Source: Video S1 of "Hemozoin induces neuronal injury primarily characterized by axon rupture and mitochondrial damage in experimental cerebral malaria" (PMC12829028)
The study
The authors work on cerebral malaria. They purify hemozoin (pHz), the crystalline by-product of hemoglobin digestion by Plasmodium, from spleens of mice infected with Plasmodium berghei ANKA, add it to primary cortical neurons from newborn mice, and examine the cells with several imaging methods and assays.

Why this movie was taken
To follow pHz and living neurons together over time. Imaging is holotomography (Nanolive 3D Cell Explorer) at 37 °C and 5% CO2. There is no fluorescent marker; grey level generally reflects refractive index, so optically denser material looks brighter. Single panel. The authors' red circle marks pHz they are following. The pHz dose for this movie is not stated, and no untreated culture is shown. Images were taken every 3 min, starting immediately after pHz was added; the printed clock runs from 11h52m02s to 16h58m29s, apparently time since imaging began. Scale bar 10 µm.

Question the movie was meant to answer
Where is the circled pHz relative to the neurons over these hours, and does its position or the neurons' appearance change?

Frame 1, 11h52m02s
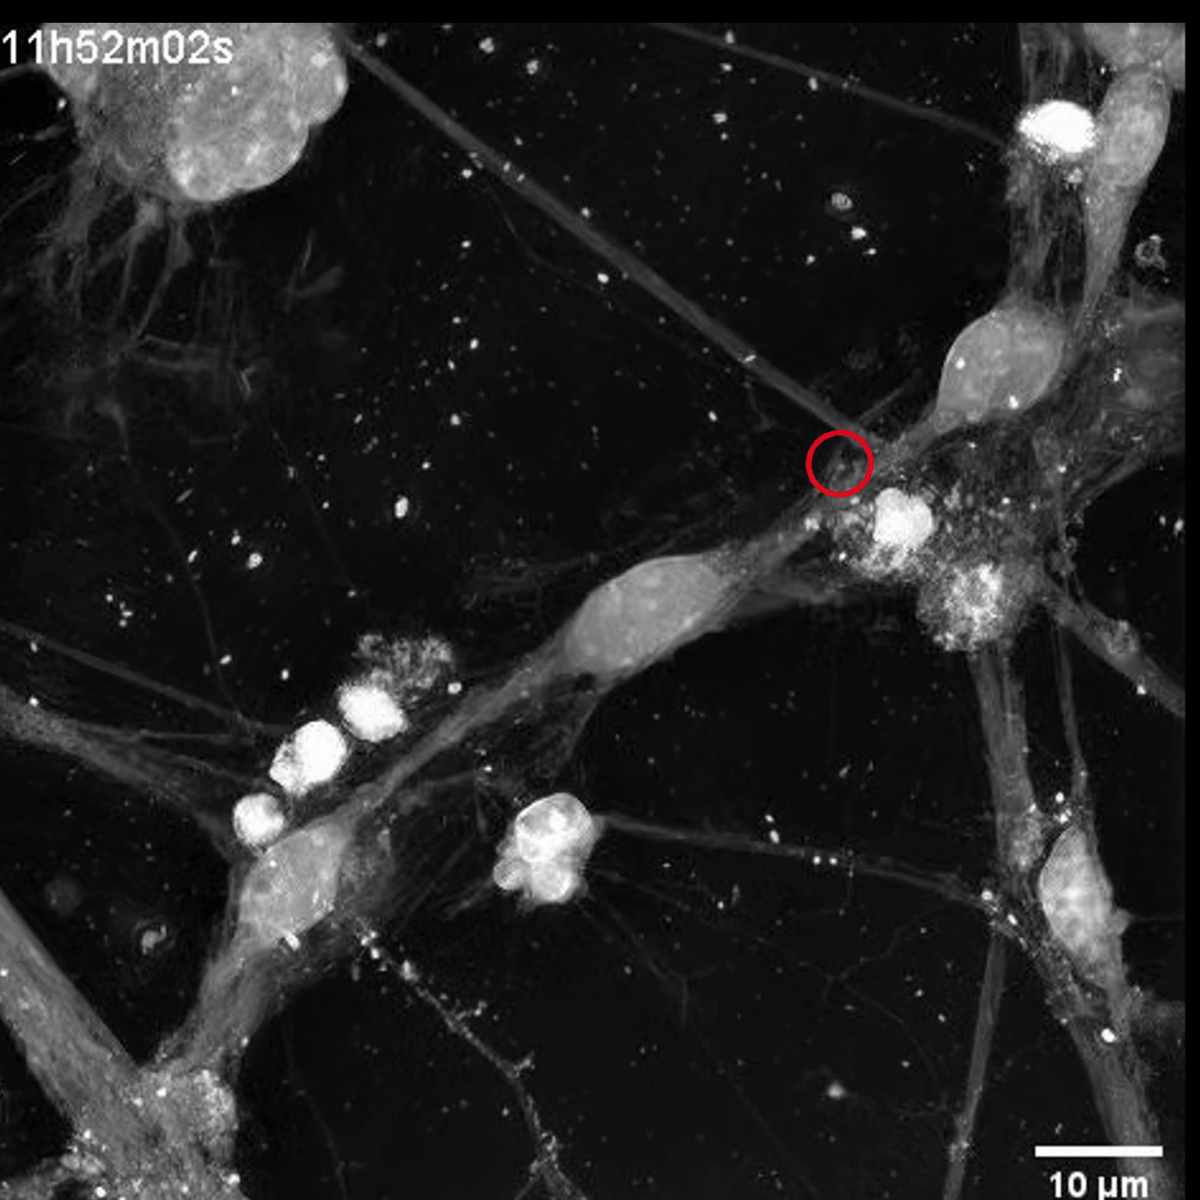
These are cortical neurons from newborn mice, which in culture settle into somata linked by axons and dendrites, often gathered into bundles, with microtubules holding the neurites in shape and carrying organelles along them. The experiment adds hemozoin, the heme crystal that malaria parasites leave behind and that infected red cells release when they burst. Phagocytes readily engulf it; whether neurons bind it, take it up or are harmed by it is less obvious, and that is what is being probed.

By the clock, the cells have already had nearly 12 hours with pHz. Several neurons still look intact, with smooth oval somata about 10 µm long and continuous, taut processes. Others probably did not survive: compact, very dense round bodies and granular remnants lie against the living cells, as expected of shrunken dead cells, and one thin neurite is studded with dense beads, either degenerating or coated with particles. Without an untreated culture, this damage cannot be assigned to pHz, since such cultures always lose some cells.

Dense specks are scattered over the substrate and along neurites, and some could be pHz, but refractive index alone does not separate crystal from debris. The circled material is faint and lies beside a neurite junction, next to a granular, dense cluster, outside any obvious soma. A projected view cannot say whether it touches the membrane.

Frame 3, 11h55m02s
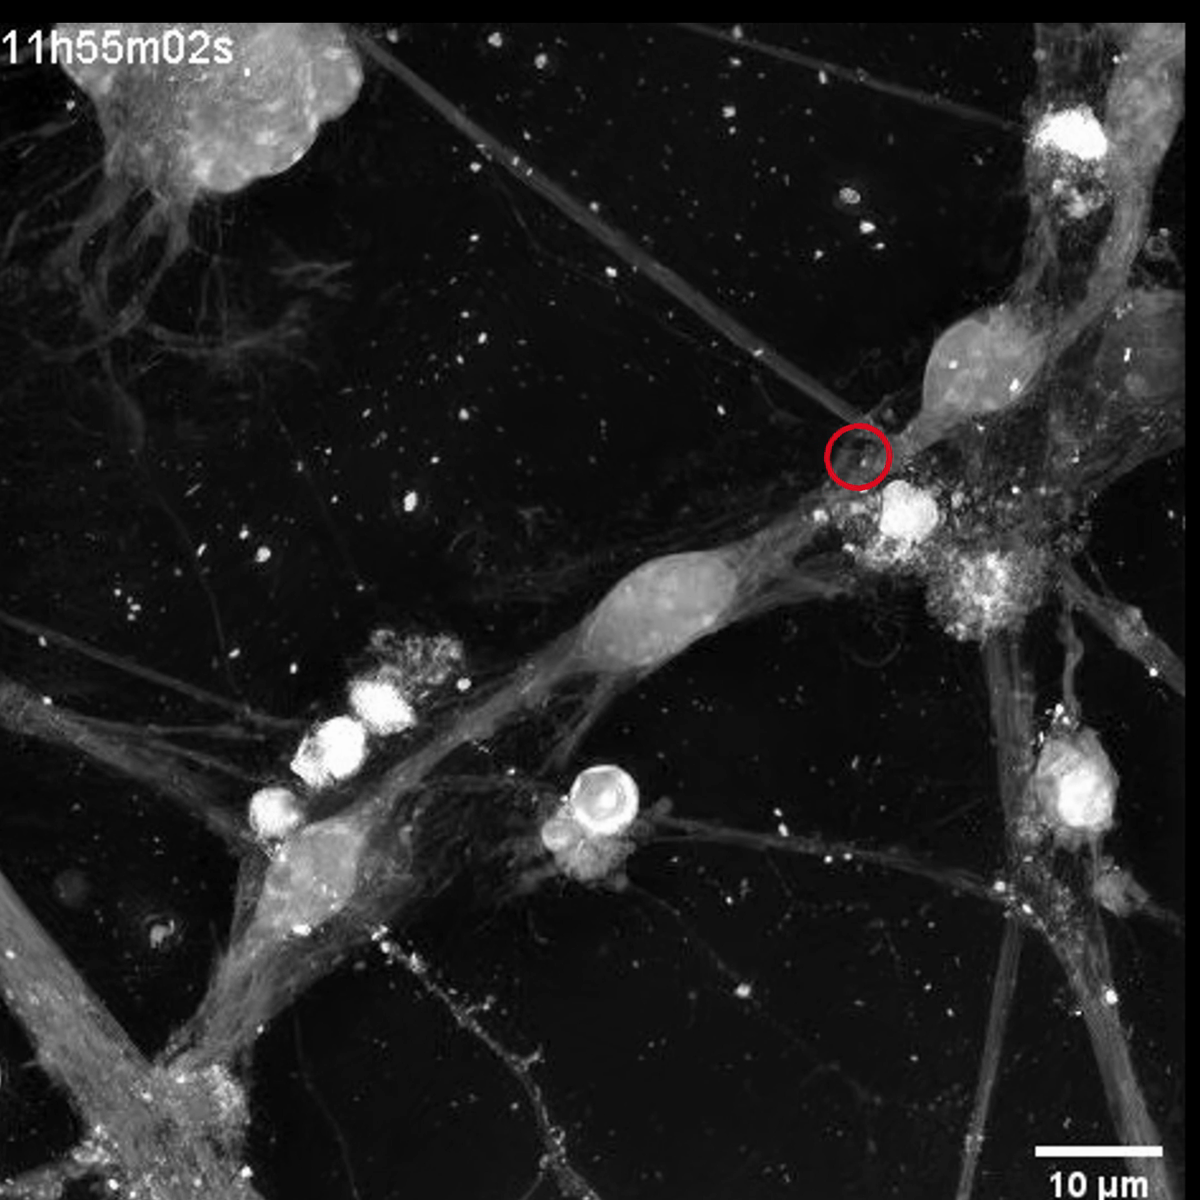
One neuron on the vertical bundle has lost its anchorage within three minutes: its soma slid roughly 8 µm along the bundle toward the granular cluster, rounded up and gained a dense core, while its leading process went slack and wavy. A small lobe stays near its old site. Soma migration would normally be much slower, so detachment and recoil under stored tension is likelier, probably with shrinkage as the cell starts to die.

The lobed dense body beside the central neurons has become a smooth, rimmed sphere above a granular, blebbed residue. Blebbing and collapse of a dying cell would fit, so it was still changing rather than an inert remnant.

The soma nearest the circle has also shifted a few micrometres toward the junction, but the central neuron keeps its shape. Allowing for stage drift, the circled material stays beside the junction, away from both failing cells, so nothing here links their collapse to that particle.

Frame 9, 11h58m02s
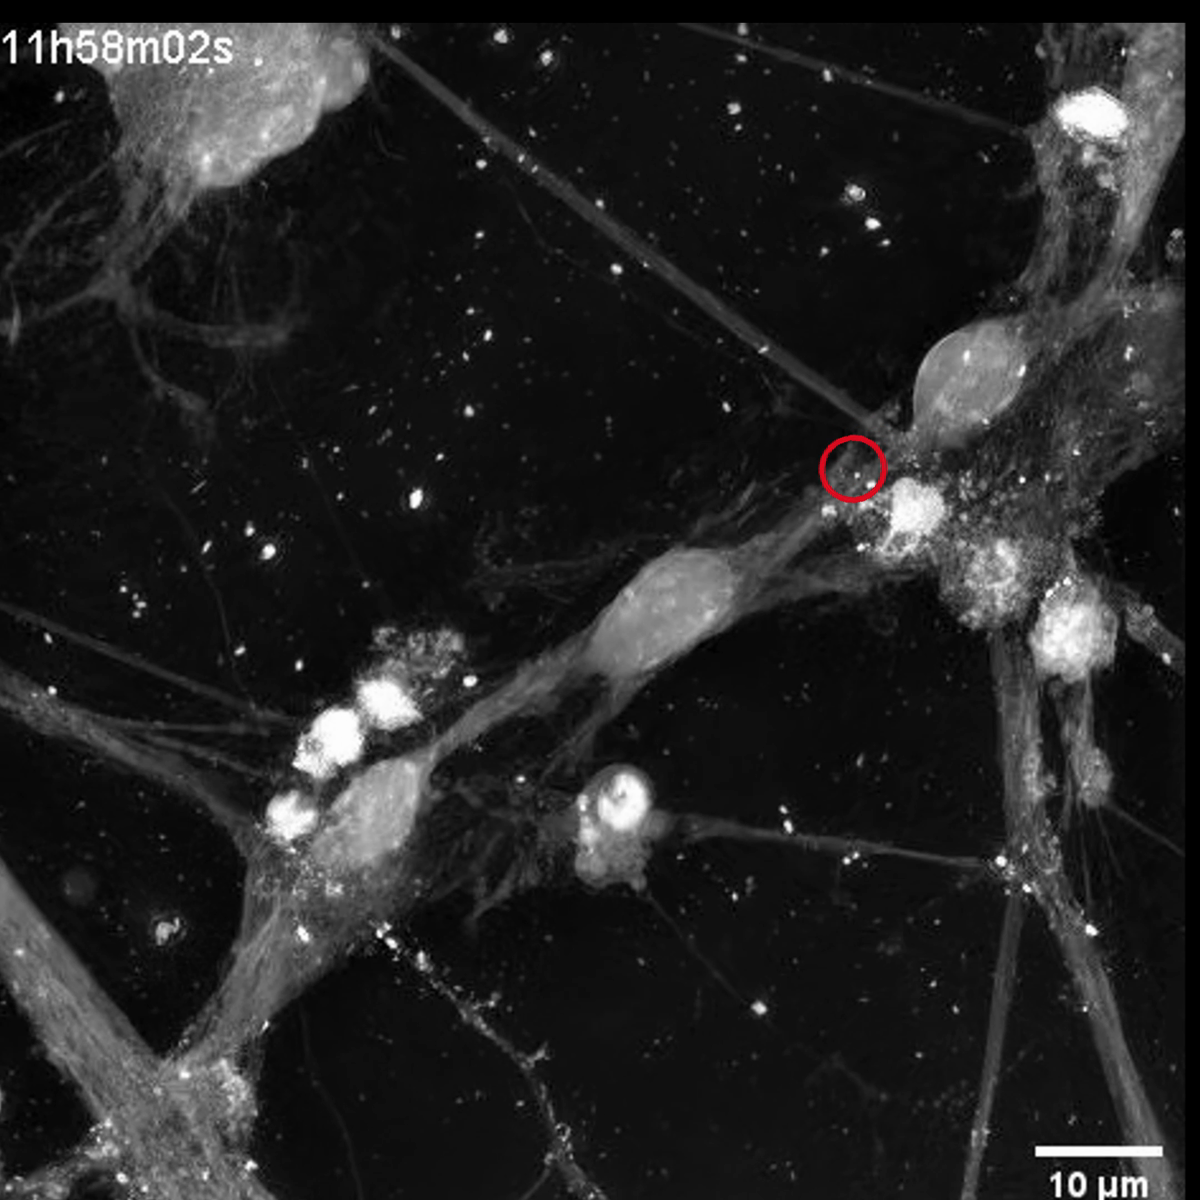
The neuron on the vertical bundle keeps being drawn up its own process, covering another 12 µm or so and ending beside the granular cluster, with the slack leading process now almost entirely taken up. Its small lower lobe, left behind three minutes earlier, is now pulled along on thin trailing strands. A second, longer step makes a single elastic recoil less likely; actomyosin contraction of the process or rapid nucleus-and-soma translocation could explain it, though the clocked speed is high for either. The soma still looks dense and rough, so this may be a failing cell.

The lower neuron's soma also advances about 6 µm along its bundle, compact and smooth, so movement here need not mean death. The central neuron stays put and intact, while the rimmed dying body becomes denser at its core and more irregular.

The circled material shifts only about 1 µm toward the neurite bundle and stays outside any evident soma; passive carriage by the moving junction could account for that.

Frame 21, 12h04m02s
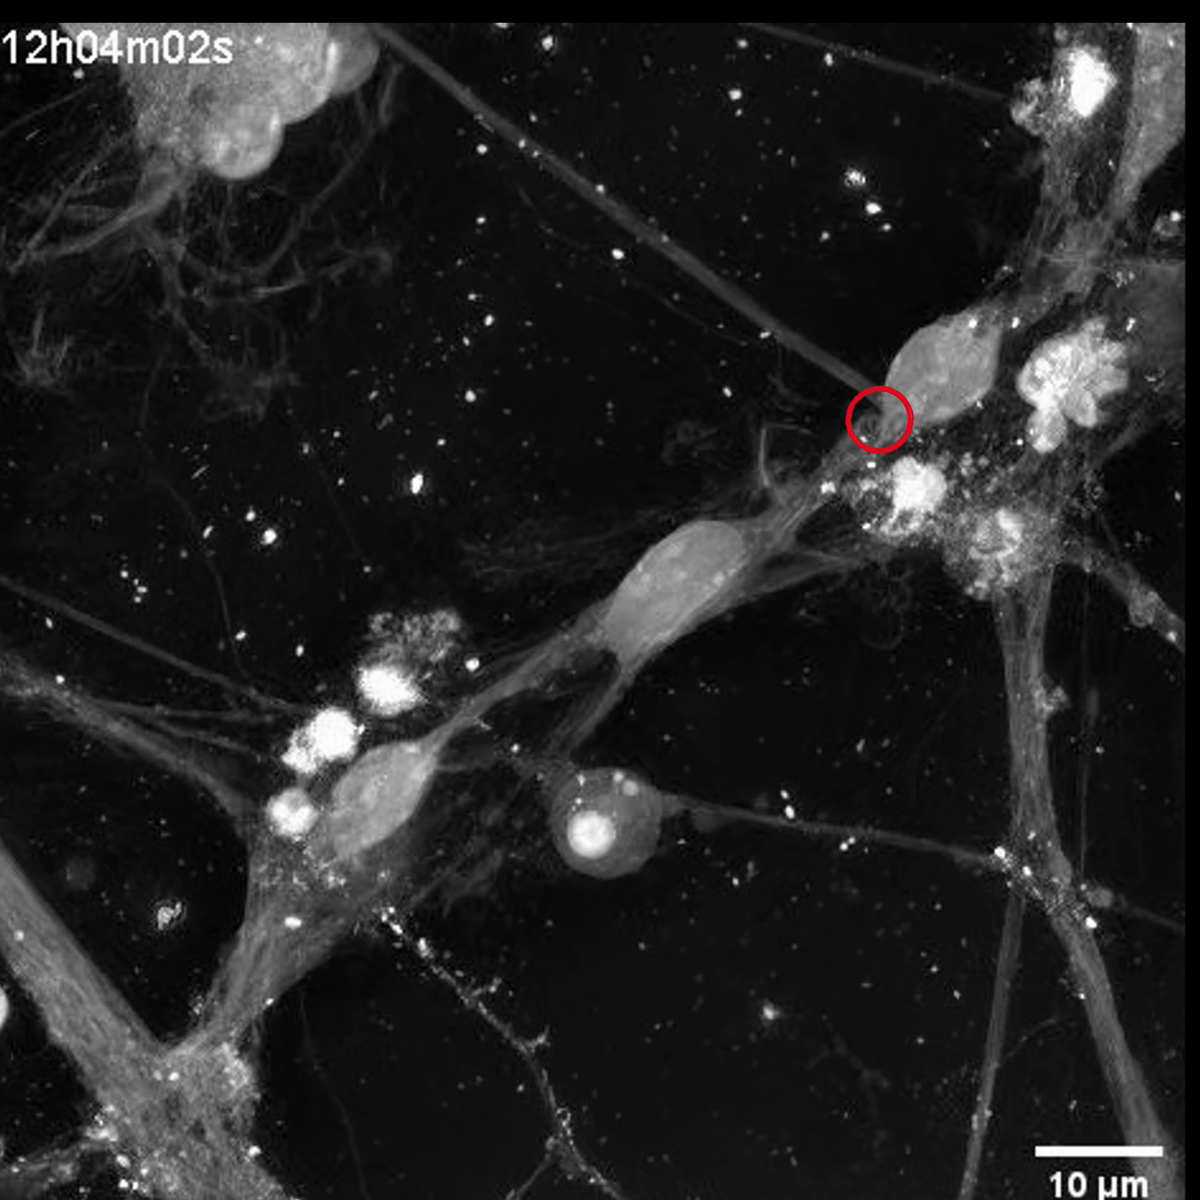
The dense cell on the vertical bundle passes the granular cluster, covering about 14 µm in the first three minutes and 5 µm in the next, and puts out petal-like lobes. Meanwhile its small lower lobe springs back to near its old site, joined to it by one thin strand. Such sustained travel could be amoeboid crawling, perhaps by a contaminating microglial cell, but about 4.5 µm/min far exceeds the 0.66 µm/min maximum measured for cultured microglial somata (PMC3853476), and blebbing also makes such lobes. A dying neuron hauled in by its contracting process remains at least as likely.

The rimmed body below the central neuron swells within three minutes into a smooth, pale sphere about 9 µm wide around a compact dense core. Water entry through a failing membrane, with condensed nuclear material inside, would fit late necrosis.

The circled speck shifts about 3 µm by 12h01m and then partly back, while the upper soma's edge advances about 2 µm until its tapered base lies beside it. The soma's approach therefore accounts for much of the contact, and similar specks nearby make the particle's identity probable rather than certain. That neuron and the central one still look intact.

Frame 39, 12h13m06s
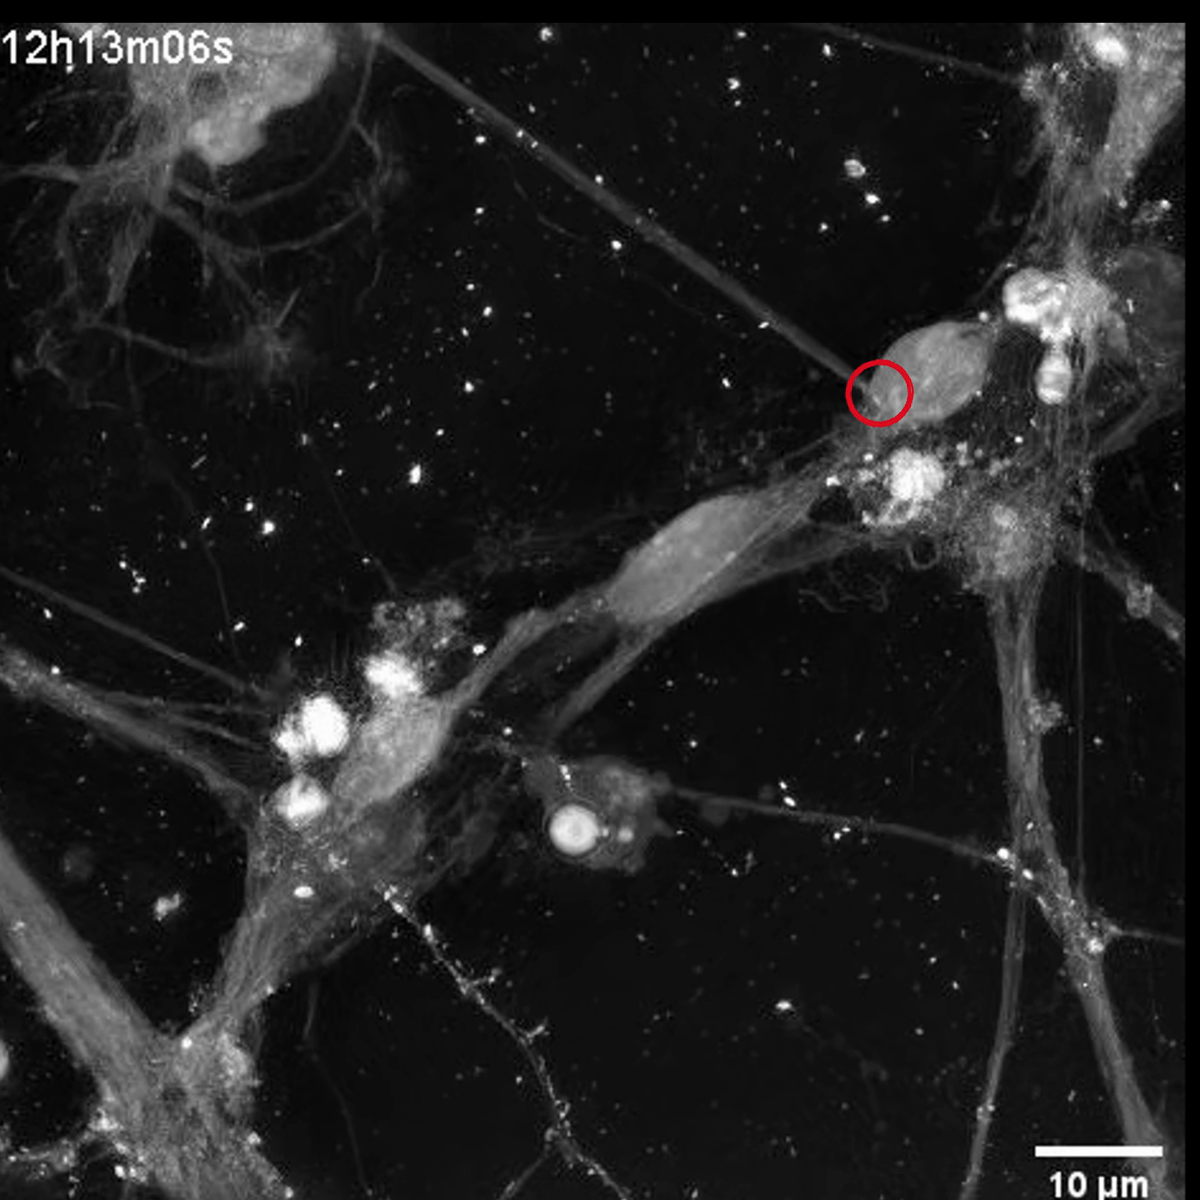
The dense cell on the vertical bundle stops and changes posture. Within the first three minutes it advances about 5 µm, draws in its petal-like lobes and leaves a fine fan against the upper neurite bundle, keeping a dense body and a rounded trailing lobe, then holds that place for six minutes. Re-spreading onto a new support would suit a motile cell; cytoplasm clinging by fine fibres while the rest condenses would suit a dying one, and nothing here identifies it.

The swollen body loses its smooth outline from about 12h10m and is ragged by 12h13m, although its pale contents still have an edge around the dense core. A failing membrane would explain this, supporting late necrosis, but rupture is not yet shown.

The lower neuron's soma glides another 3–4 µm along its bundle, and the central one, until now stationary, shifts about 2 µm and lengthens slightly; both stay smooth and connected.

The circled speck moves about 2 µm and now overlaps the upper soma's tapered edge. At 12h10m a looped rim encloses a less dense patch beside it, which could be a membrane ruffle closing around the particle or merely folded neurite. Closer association is likely, but surface binding would look the same as uptake in projection.

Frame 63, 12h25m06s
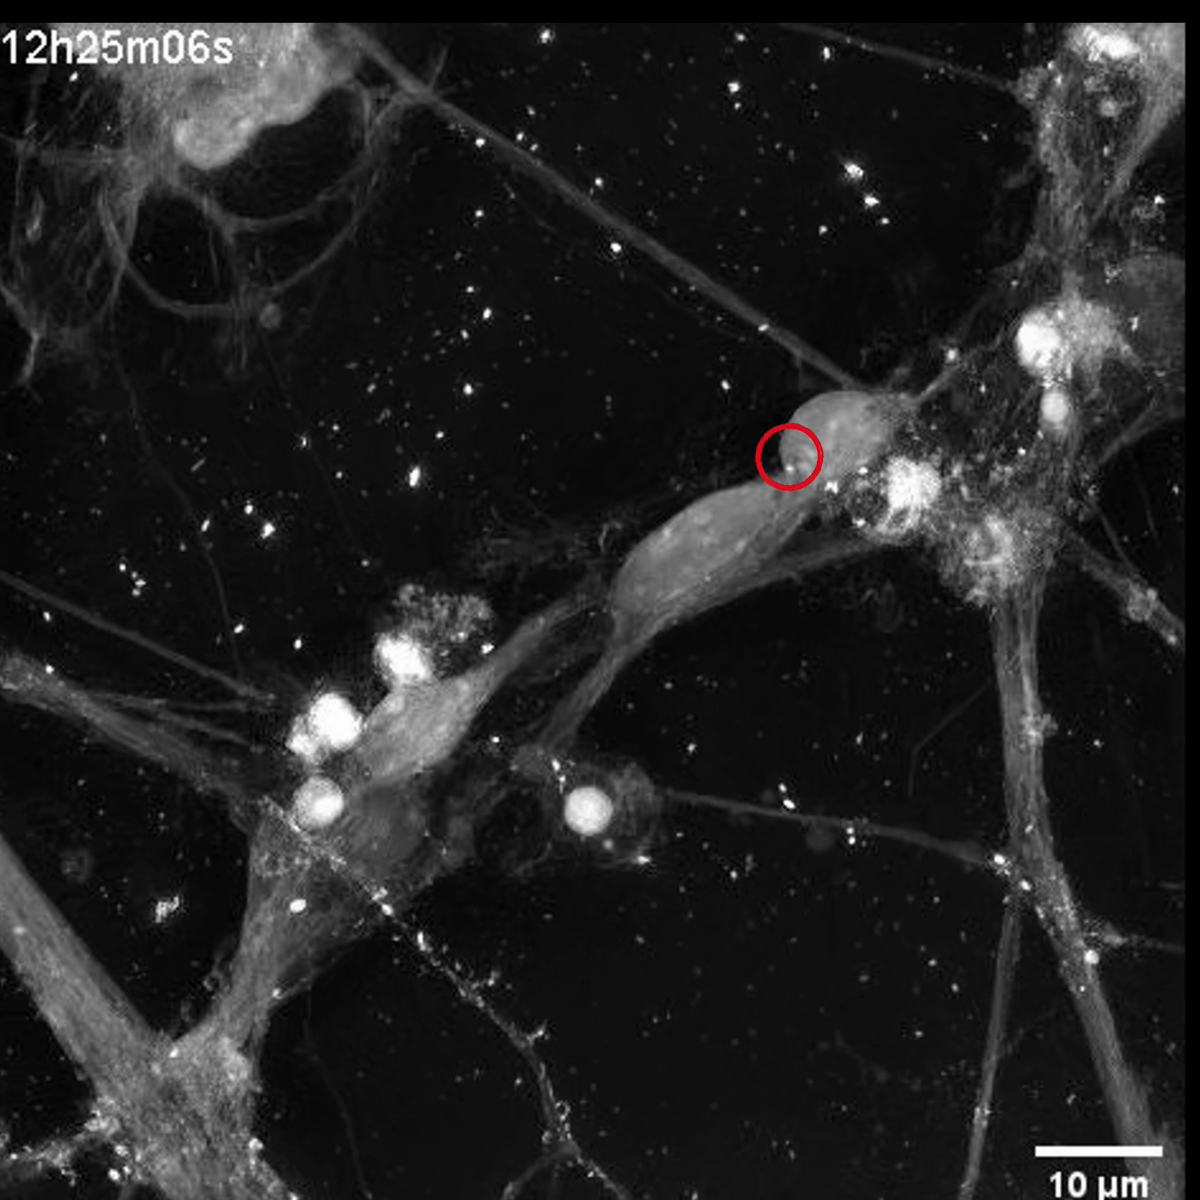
The upper neuron is translocating along the neurite bundle: its soma covers about 9 µm in 12 minutes, reaches the central neuron's tip and leaves a narrowing process behind. Specks on the substrate stay put, so this is not stage drift. A smooth soma moving within a persisting process fits nucleokinesis, and the speed matches cortical neurons migrating along neurite bundles in culture, about 50 µm/h (PMC2440755), although pull from the bundle could contribute.

The circled pHz appears to keep to the soma's leading edge, lying at its rim at 12h16m and within its outline from 12h19m. The match supports attachment or uptake, but no distinct speck can be picked out at 12h22m, the soma has dense spots of its own, and a particle above or below it would look identical.

The cell on the vertical bundle stops spreading, draws back about 4 µm and condenses into a dense sphere beside a second dense body and a pale sheet, which favours death over crawling. The swollen body near the central neuron rounds up again by 12h19m, then breaks up at 12h25m around its persistent core, so final rupture probably comes only now. In other dying cells, swelling activates the membrane-permeabilising protein NINJ1 (PMC10657445). Dense bodies beside the lower neuron shift with its soma by 1–3 µm, so they may adhere to it. The neurons themselves still look intact.

